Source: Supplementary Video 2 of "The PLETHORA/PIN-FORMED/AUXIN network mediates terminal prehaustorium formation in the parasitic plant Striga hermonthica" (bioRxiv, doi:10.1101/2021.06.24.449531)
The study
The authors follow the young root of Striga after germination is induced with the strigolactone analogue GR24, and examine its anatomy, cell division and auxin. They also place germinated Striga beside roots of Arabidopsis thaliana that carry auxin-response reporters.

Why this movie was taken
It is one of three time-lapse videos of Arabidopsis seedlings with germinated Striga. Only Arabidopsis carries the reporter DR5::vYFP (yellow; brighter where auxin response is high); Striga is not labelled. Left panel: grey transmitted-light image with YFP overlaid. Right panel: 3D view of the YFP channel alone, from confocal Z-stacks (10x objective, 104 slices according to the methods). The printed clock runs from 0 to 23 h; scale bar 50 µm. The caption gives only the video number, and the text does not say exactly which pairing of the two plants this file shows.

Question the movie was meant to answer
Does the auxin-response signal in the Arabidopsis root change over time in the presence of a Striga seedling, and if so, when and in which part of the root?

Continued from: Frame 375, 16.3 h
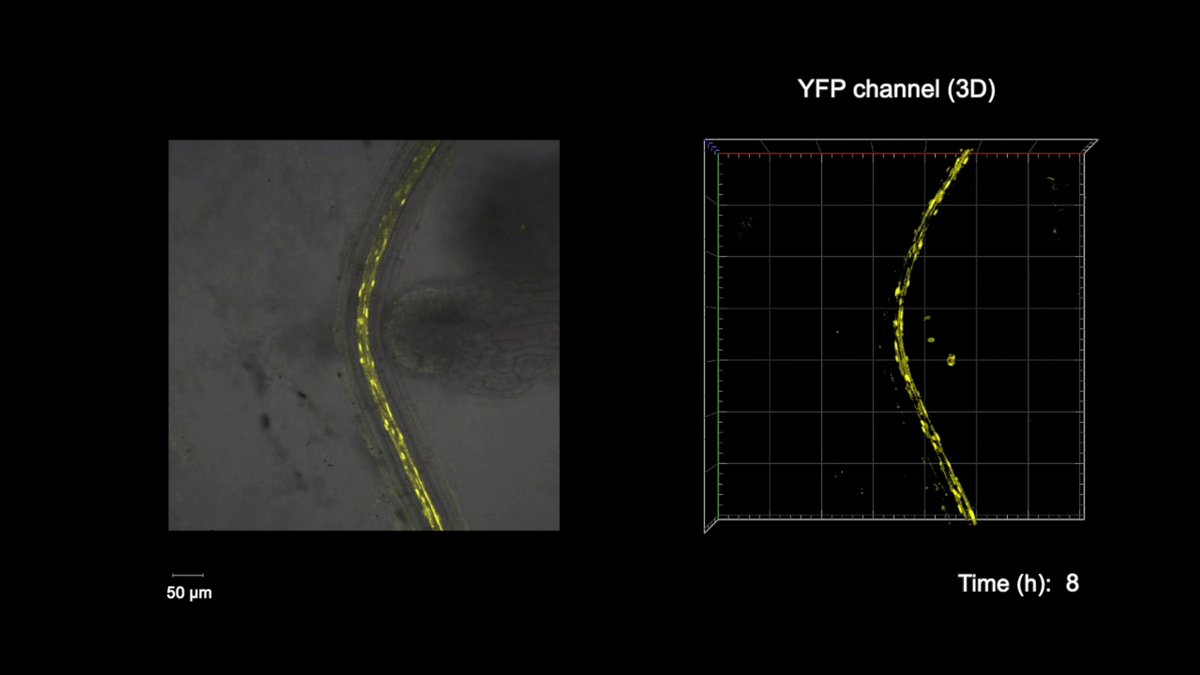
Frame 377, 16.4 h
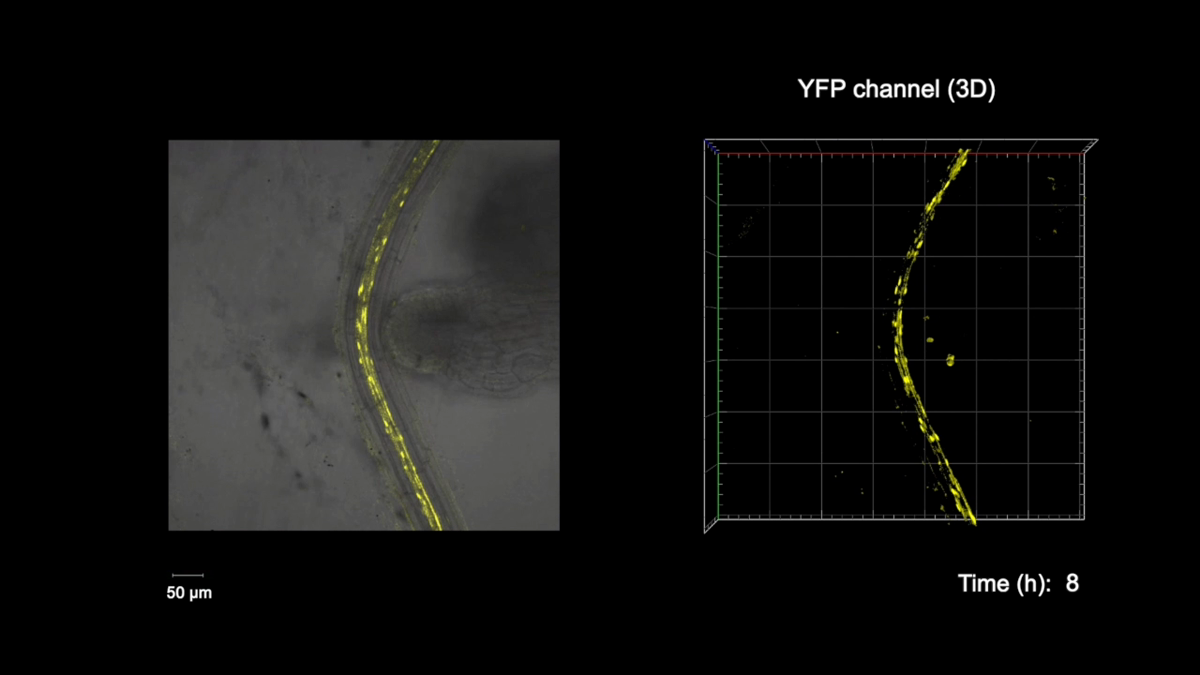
The host's vascular auxin response probably has not changed here. The printed clock stays at 8 h, and although the DR5::vYFP strand thins in 3D and breaks into separate spots, mainly from the bend toward the top of the field, the overlay still shows positive stelar cells along the whole stretch. YFP normally persists too long for so quick a loss. Faint specks in the empty medium and along the host's convex flank weaken at the same time, so a shift in focus or detection fits better than cells switching off the reporter.

The gain in continuity I described between 6 and 8 h is therefore within this fluctuation and should not be read as rising auxin response. The flank specks likewise give little support for a response in stretched outer cells.

The presumed Striga tip and the bend barely move. Cell outlines behind the tip are clearer, probably from focus, with no visible penetration.

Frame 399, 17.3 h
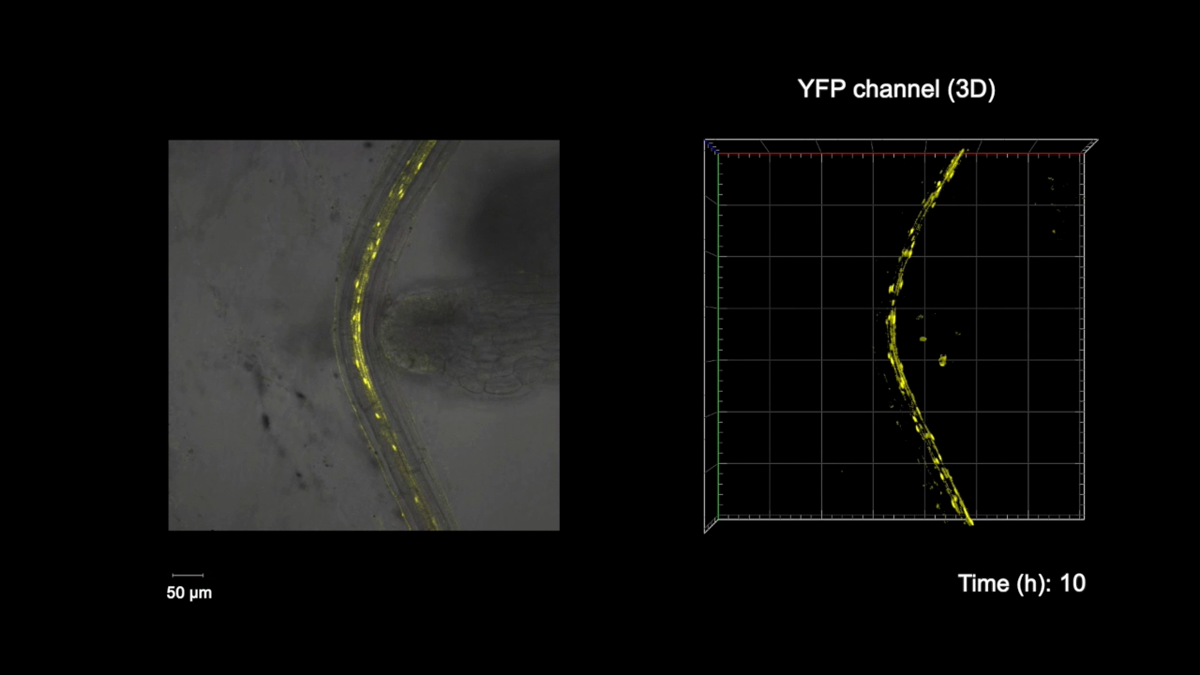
The host keeps its vascular auxin response along the whole visible stele between 8 and 10 h on the printed clock, with no local rise at the contact. The signal does sag: DR5::vYFP in the 3D view slips by about 15%, at the bend and elsewhere, so this is not a loss specific to the contact. In the overlay, signal progressively disappears from the straight stretch below the bend while the bend stays bright, which could pass for concentration beside the presumed Striga tip. The 3D view still shows positive files throughout that stretch, so those cells have most likely left the overlay's plane, perhaps because the pushed root is tilting or rolling. The same depth change could explain much of the 3D sag.

The tip, its off-stele spots and the host's bend advance together by roughly 10 µm while debris stays put, so the push continues without visible penetration. In other work, lateral roots form on the convex side of bends in Arabidopsis roots, and local auxin accumulation there has been proposed as the cue (PMC4762386). No comparable focus appears here; the flank signal remains a faint outline. A similar faint rim on the presumed Striga tip, which is unlabelled, suggests autofluorescence for both.

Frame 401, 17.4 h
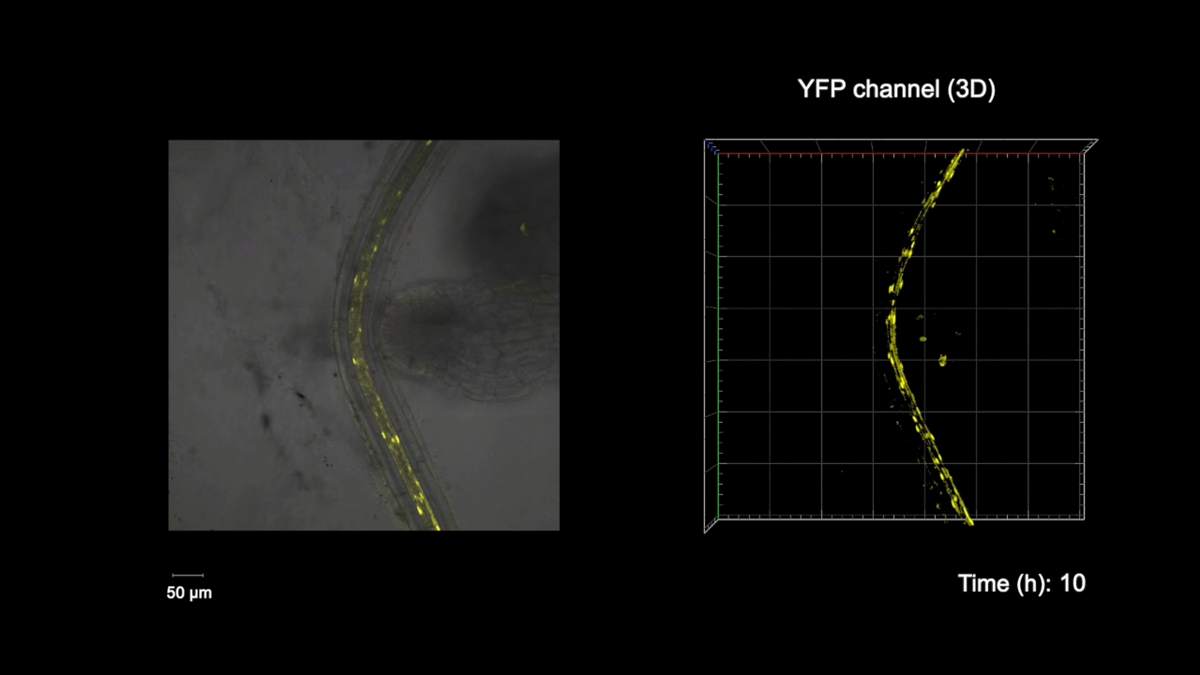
The host's vascular auxin response has not changed: the clock still reads 10 h and the 3D view of DR5::vYFP is the same throughout the stele. In the overlay alone, stelar cells at the bend and toward the top of the field dim abruptly, while those in the straight stretch below the bend reappear as bright, compact spots. Host cells could not lose and gain YFP that fast in opposite directions, so the overlay has almost certainly moved to another focal plane. This supports my reading that the lower cells had only left the plane, and suggests the pushed root crosses depths along its length. The apparent concentration beside the presumed Striga tip therefore was not a local auxin response.

The faint rims on the host's flank and on the tip weaken too, and a spot appears in the blurred body off the host, probably autofluorescence. The tip and bend stay essentially in place, with no visible penetration.

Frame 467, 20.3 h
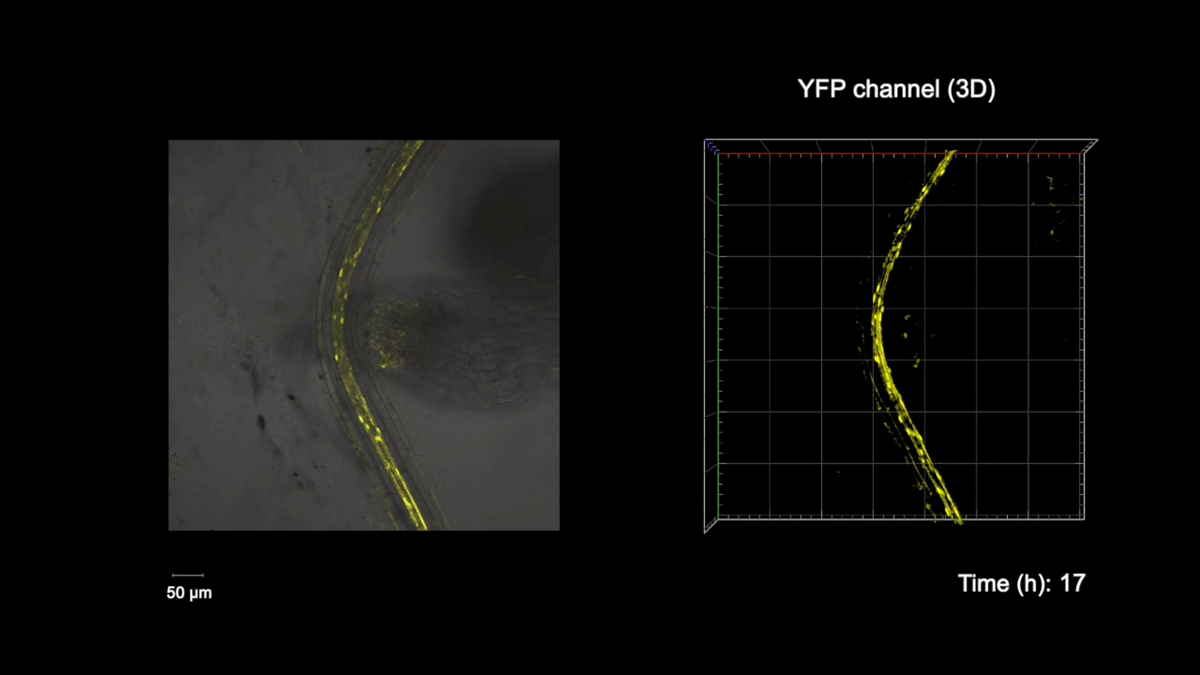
The host's vascular auxin response probably rises regionally here. Between 10 and 14 h on the printed clock, DR5::vYFP files in the 3D view thicken and join, the total growing by nearly half, and they then stay so through 17 h, well beyond the earlier flicker. The gain centres on the bend and the straight stretch just below it, where signal grows about 1.5- to 2.5-fold, and it tapers along the root; both ends of the visible stele hardly change. It thus surrounds the site where the presumed Striga tip presses, but spreads over a few hundred micrometres and is no tight focus. The unchanged ends argue against a simple increase in detection. A changed depth of the bent stretch remains possible, since the single-plane overlay does not show the gain at the bend. Bending, obstructed auxin flow or a Striga signal could contribute, but none is tested.

From about 13 h, thin traces persist along the host's convex flank, mostly below the bend. Weak response in stretched outer cells is possible, as is wall autofluorescence.

The presumed Striga keeps advancing until about 16–17 h, partly confounded by field drift. Its flank behind the tip bulges further outward, with enlarged, curved cell files, so the root is thickening as it pushes. The ring-like spot dims and comes roughly 20 µm closer to the host stele, while the small apical spots keep their distance, which gives little support for general flattening of the tip. Penetration is not visible. Fine specks across the tip by 16–17 h appear only in the overlay, probably autofluorescence entering focus.

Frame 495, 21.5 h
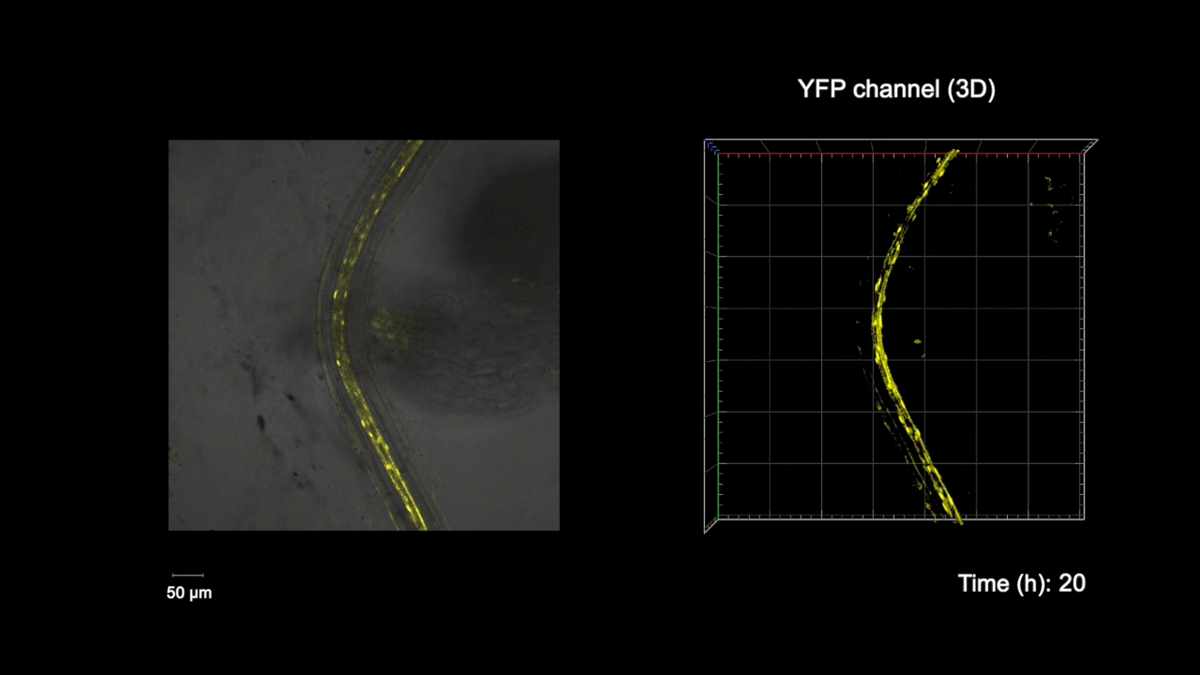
The host's vascular auxin response has levelled off. Between 17 and 20 h on the printed clock, DR5::vYFP stays strong along the whole visible stele, still fullest at and just below the bend, with no new focus beside the presumed Striga tip and no spread into cortex. The earlier gain therefore seems to have reached a plateau. Small changes in individual files are within the usual flicker, and the faint convex-flank traces persist below the bend without strengthening.

The push has stalled, since the tip and the host's bend barely move in 3 h. The Striga root nevertheless keeps widening: its free flank behind the tip moves outward by several more micrometres, and large, rounded cells are now outlined in the bulge. A switch from elongation to radial expansion would fit haustorium formation. In Striga generally, the root meristem then divides less and its cells differentiate (PMC10752351). Simple mechanical resistance from host and medium could also stop the advance. I see no haustorial hairs or penetration.

The tip signal changes from fine specks into a dimmer, smaller patch of cell-like outlines, and only a small spot or two remain there in 3D. Autofluorescence of unlabelled Striga cells, seen through a shifting focal plane, probably explains this; it does not report auxin.

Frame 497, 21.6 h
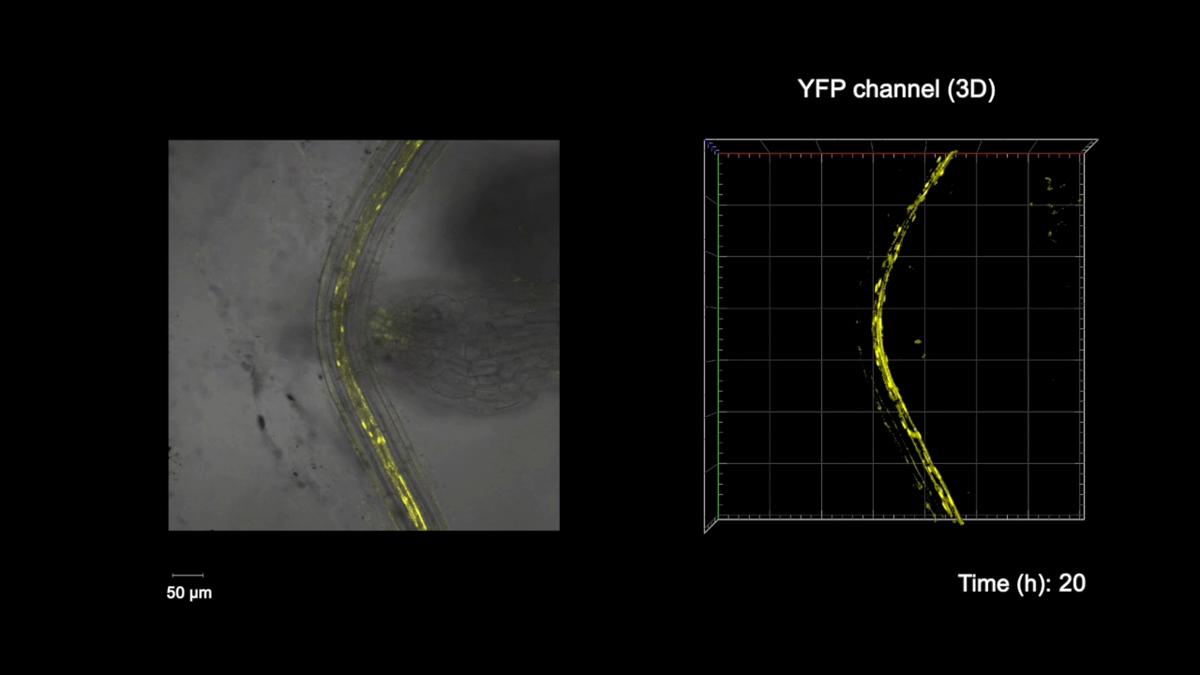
The host's vascular auxin response has not changed: the printed clock stays at 20 h, and DR5::vYFP keeps nearly the same pattern in 3D along the whole visible stele. In the overlay, a few stelar cells sharpen or fade, mainly in the straight stretch below the bend. At the same time the transmitted image brightens and host cell walls become crisper, so a small change of focal plane or display explains this better than altered reporter expression.

The sharper walls do add anatomy. The outer cell files on the convex side run unbroken around the bend, and the stele passes the contact without an obvious gap or kink, so the host seems to bend without gross tissue damage. On the concave side, the outer files blur where the presumed Striga tip presses, so shallow entry there cannot be excluded, but none is visible. The tip keeps its patch of cell-like outlines, probably autofluorescence, and neither it nor the bend advances.

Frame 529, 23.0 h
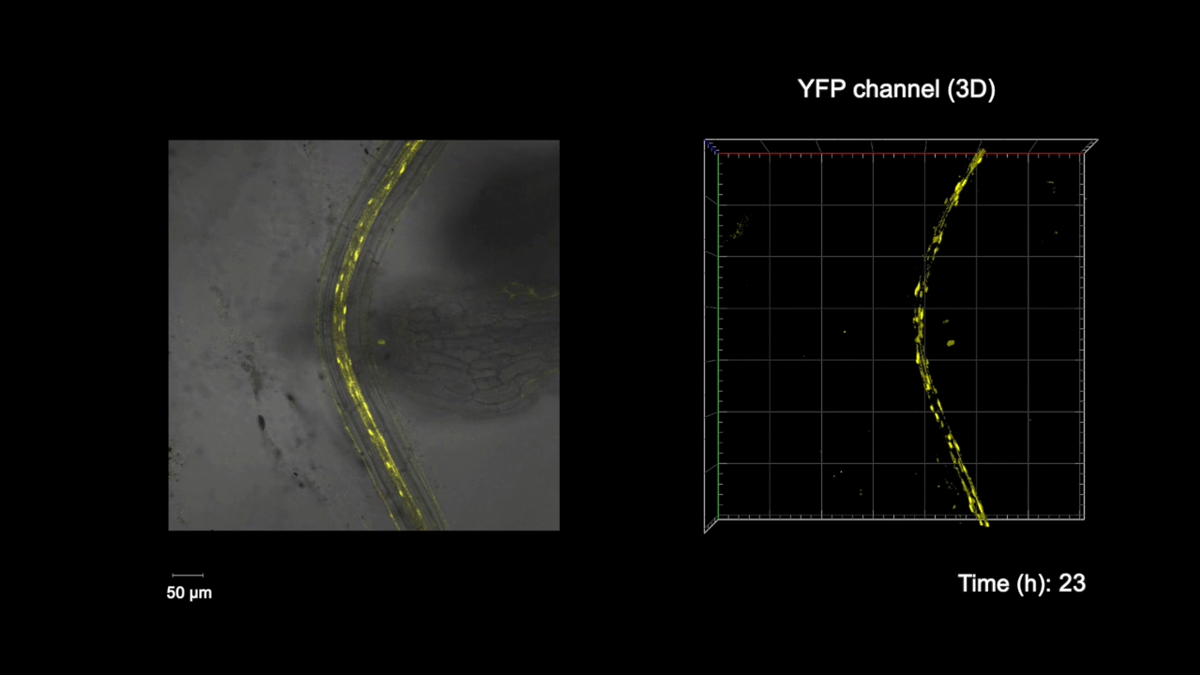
The host probably keeps its vascular auxin response to 23 h on the printed clock, with signal fullest at and below the bend but no tight focus at the contact. From 20 h until partway through hour 22, DR5::vYFP holds its plateau along the stele. The 3D strand then breaks abruptly into separate compact spots and jumps about 70 µm toward the Striga side, while the host in the overlay stays put and its stelar cells at and above the bend look brighter. These last 3D views are a repeat of the opening stacks of this second recording, so they say nothing about reporter loss at 22–23 h; the last valid 3D view is still at the plateau. The convex-flank traces and the ring-less Striga tip in these repeats likewise belong to the start of the recording.

In the overlay, which does continue, neither the tip nor the host's bend advances, so the push remains stalled. The Striga root stays swollen behind its apex, its free flank creeping outward still, and large outlined cells now lie close to the tip. This fits early haustorial differentiation, although a changed focal plane also exposes these cells. I see no haustorial hairs or penetration.

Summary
In Arabidopsis, auxin relieves Aux/IAA repression of ARF transcription factors, and DR5::vYFP reports that response in cells of the mature stele. The unlabelled neighbour, whose blunt tip and cell files suggest a Striga root, meets the host epidermis by about 3–4 h on the first printed clock. It then pushes the host into a bow, at about 7 µm per hour, probably by elongation behind its tip. During this recording, stelar DR5::vYFP fades, mostly between 1 and 4 h, and is nearly gone by 17–20 h. The Striga root thickens just behind its tip late in this recording.

After a break of unknown length, a second 0–23 h recording, probably of the same root bent further, shows strong signal along the whole stele. Signal climbs over the first 8 h, dips to 10 h, climbs again to 14 h and then levels off at about twice its starting level. The rise centres on the bend where Striga presses. The push continues to about 16–17 h and stalls, while the Striga flank goes on bulging. I see no haustorial hairs or penetration. The 3D views from partway through hour 22 onward repeat the opening stacks of this recording, so their apparent weakening has no biological meaning.

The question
The movie answers this partly. Auxin-response signal changes within the host stele, in opposite directions: it falls from 0 to 20 h in the first recording (frames at 0.0 and 9.0 h), then is strong in the second and rises further (12.6 to 15.5 h, and 17.4 to 20.3 h). In the 3D view this rise is roughly two- to threefold at and just below the contact and close to nil at the outer ends of the visible stele, so it is regional, though spread over a few hundred micrometres. No tight focus forms at the tip and there is no clear spread into cortex or epidermis; faint convex-flank traces from 13 h remain ambiguous. The bend itself, a change in depth of the bent stele, detection settings, the unseen pause and the lack of a Striga-free root prevent attributing the change to Striga. The companion videos lean the same way without settling it: host signal persists for 17 h and ends with bright stelar cells flanking the contact in Video 1, but holds or declines slightly over 12 h in Video 3, where the Striga tip does not touch the root.

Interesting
First, the presumed Striga root displaces the host for hours, then stalls while still widening behind its tip. In Striga's family, cells expand within hours of sensing haustorium-inducing factors (PMC6726735), and in Striga the root meristem differentiates into the haustorium (PMC10752351), so this may be a haustorium beginning without entry. I am confident of the displacement and thickening, but not of their meaning. Counting dividing cells with EdU, and comparing roots with and without DMBQ, would test it.

Second, the reporter fades in one recording and rises in the next. An off-host spot, probably autofluorescent, stayed nearly steady from 6 to 13 h while the stele lost most of its remaining signal, and the second recording, with about twice as many stacks, showed no fade. Both weaken detection failure or simple bleaching as the explanation, provided settings matched, but do not exclude them. Roots with and without Striga, imaged at matched laser dose with a constitutive reference reporter, would separate these.

Third, the response rises in the stele around the bend, yet I see no convex-side focus or lateral root primordium, although lateral roots elsewhere form on the convex side of bends (PMC4762386). Auxin flow may be slowed in the bent stele, or this stretch may no longer be able to start a lateral root. This is speculative. Bending matched roots with an inert rod would show whether Striga itself is needed.

